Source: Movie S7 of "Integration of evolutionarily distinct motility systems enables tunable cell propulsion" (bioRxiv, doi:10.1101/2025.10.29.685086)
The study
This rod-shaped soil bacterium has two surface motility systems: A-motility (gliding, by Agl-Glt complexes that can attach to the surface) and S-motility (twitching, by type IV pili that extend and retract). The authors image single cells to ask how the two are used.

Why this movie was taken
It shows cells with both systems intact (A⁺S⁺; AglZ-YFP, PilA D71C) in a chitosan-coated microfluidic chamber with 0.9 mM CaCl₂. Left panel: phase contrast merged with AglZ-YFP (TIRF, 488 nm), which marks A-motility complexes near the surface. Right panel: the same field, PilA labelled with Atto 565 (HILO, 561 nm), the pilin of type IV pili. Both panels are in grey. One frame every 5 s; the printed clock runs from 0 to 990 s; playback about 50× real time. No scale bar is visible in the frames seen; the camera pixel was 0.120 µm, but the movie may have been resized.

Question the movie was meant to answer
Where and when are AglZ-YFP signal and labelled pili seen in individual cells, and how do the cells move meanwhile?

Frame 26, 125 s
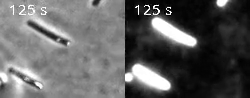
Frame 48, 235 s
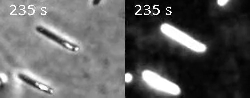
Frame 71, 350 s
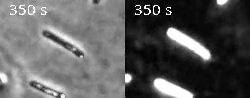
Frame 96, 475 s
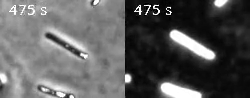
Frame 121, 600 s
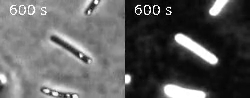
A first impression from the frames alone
An A-motility adhesion site seems to go dark and light up again at the same place on the chitosan. Seen: the fixed AglZ-YFP cluster of about 190-310 s fades by about 330 s. A weaker mid-body spot is then visible at about 395-505 s, while the cell advances, and by my reading of the contact sheets it lies at nearly the same place on the substrate. Known: focal adhesions are usually described as assembling at the front and coming apart for good near the rear. Inference: an outer-membrane Glt part or a slime imprint may stay on the surface and recruit the cytoplasmic AglZ side again. Small changes in cell height within the TIRF field could also make a persistent cluster vanish and return.

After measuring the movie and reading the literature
Bacterial adhesion spot dims, then brightens nearby
In one gliding Myxococcus cell, a spot of the motility protein AglZ blurs out for about half a minute and a weaker spot then appears within about 0.4 micrometre of the same place on the surface; whether it is the same adhesion cannot be told, and the paper's own plot of this cell already contains the event.

What cannot be settled comes first. Whether the second spot is the same adhesion needs the raw TIRF channel, an outer-membrane Glt marker and a membrane-height control; none is available. My test for residual signal in the dim interval came out negative in this movie.

A-motility works through adhesions that stay put while the cell slides over them; AglZ-YFP marks their cytoplasmic side. The first reader thought one adhesion went dark and lit up again at the same place. I tracked the cell from the pilin panel and read AglZ along its axis in surface coordinates; drift was negligible.

Seen, once in one cell: a cluster at s=5.5-7 px creeps forward to about 9 px and fades by 320 s. No distinct peak remains for about 30 s. A weaker spot then lies at 6-7.8 px from 355 s to about 545 s, while the leading pole advances about 8 px. It lies 0.5 px from the 230-262 s position but 2.5 px, about 0.4 um, from the last bright position. A random place would match one given old site that well with probability about 0.11-0.13, so position alone is weak evidence.

Is the gap dark? The site stays 16-21 grey levels above its rear flank, against 5-8 after final loss. But it is dimmer than the region just ahead, and spot-free places in the same frames vary as much. The panel also merges phase with fluorescence. The better evidence is the paper's Fig. 2b, a TIRF kymograph of this cell, where by eye a diffuse band joins the two episodes; Fig. 2c nevertheless has two tracks, as its 10-frame limit allows.

Brightness swings at fixed places occur at a second site of this cell and at 7 of 12 sites in 3 of 3 cells of Movie S6; 5 of 12 sites showed none, and drifting clusters may inflate the count. The one A+S- cell of Movie S1 looked steady, but the authors' A+S- kymographs also include patchy streaks, so no dependence on pili is claimed.

I favour, at about 45%, one zone whose AglZ content fluctuates, as motors are known to come and go at static adhesions. A new cluster near the old place is nearly as likely (35%). Height change may contribute: the pole dips too, but a spot between it and the site brightens. A surface imprint is untested.

The paper plots the event without remark in the passages read. Low interest: a real dimming and return nearby, of unknown cause.

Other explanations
(a) The first cluster advances and disperses or becomes the s=12-14 spot, and a new, separate cluster forms near the old place: about 35%. FOR: peaks at 9.8, 12, 13.5, 14 over 320-335 s; chance match 0.11-0.13 or more; two tracks in Fig. 2c. AGAINST: the diffuse band in Fig. 2b.
(b) Cell height in the TIRF field as the sole cause: about 15%. FOR: the leading pole also dips (202, 133, 199 at 330, 340, 360 s); published height changes of about 90 nm. AGAINST: the spot at s=14 brightens meanwhile (121 to 164), and the lower cell and phase contrast are steady. A local lift cannot be excluded without a membrane dye.
(c) Outer-membrane Glt or slime imprint recruiting AglZ again: about 5%, untestable here.

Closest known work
Nearest: PMC11444678 (opened). Adhesions look static but are dynamic: single motors move, stall in an adhesion, move on. Same: the place outlasts its molecules. Differs: single-particle AglR; no whole-spot dimming and return in the passages read. Left as new: only the description of one dim-and-return event, which the source paper already plots.
PMC6992375 (opened): basal height changes of about 90 nm in gliding cells; differs: no AglZ.
PMC9120999 (opened): motors switch between stationary, directed and diffusing; adhesions regularly spaced; review.
PMC4014417 (opened): clusters form at the leading pole, disperse at the lagging pole; no return.
No search hit described re-use of a vacated site (only openings seen for papers not opened).

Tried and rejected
Stage drift and duplicated frames: excluded. Global focus or illumination loss: lower cell and phase contrast steady at 310-360 s. My own first claim that the movie proves residual signal in the gap: withdrawn, because the two-flank and null tests failed. Top-hat 2D centroids in a check locked onto the phase halo and were discarded; redone near the centreline, where the 450-500 s value (n=1.6) probably still drifts to the halo. First S6/S1 script failed, redone. The last 6-7 frames of the main kymograph are corrupt from cell contact. Not possible here: raw TIRF channel of this cell, outer-membrane or slime marker, membrane dye, numeric reading of Fig. 2b.

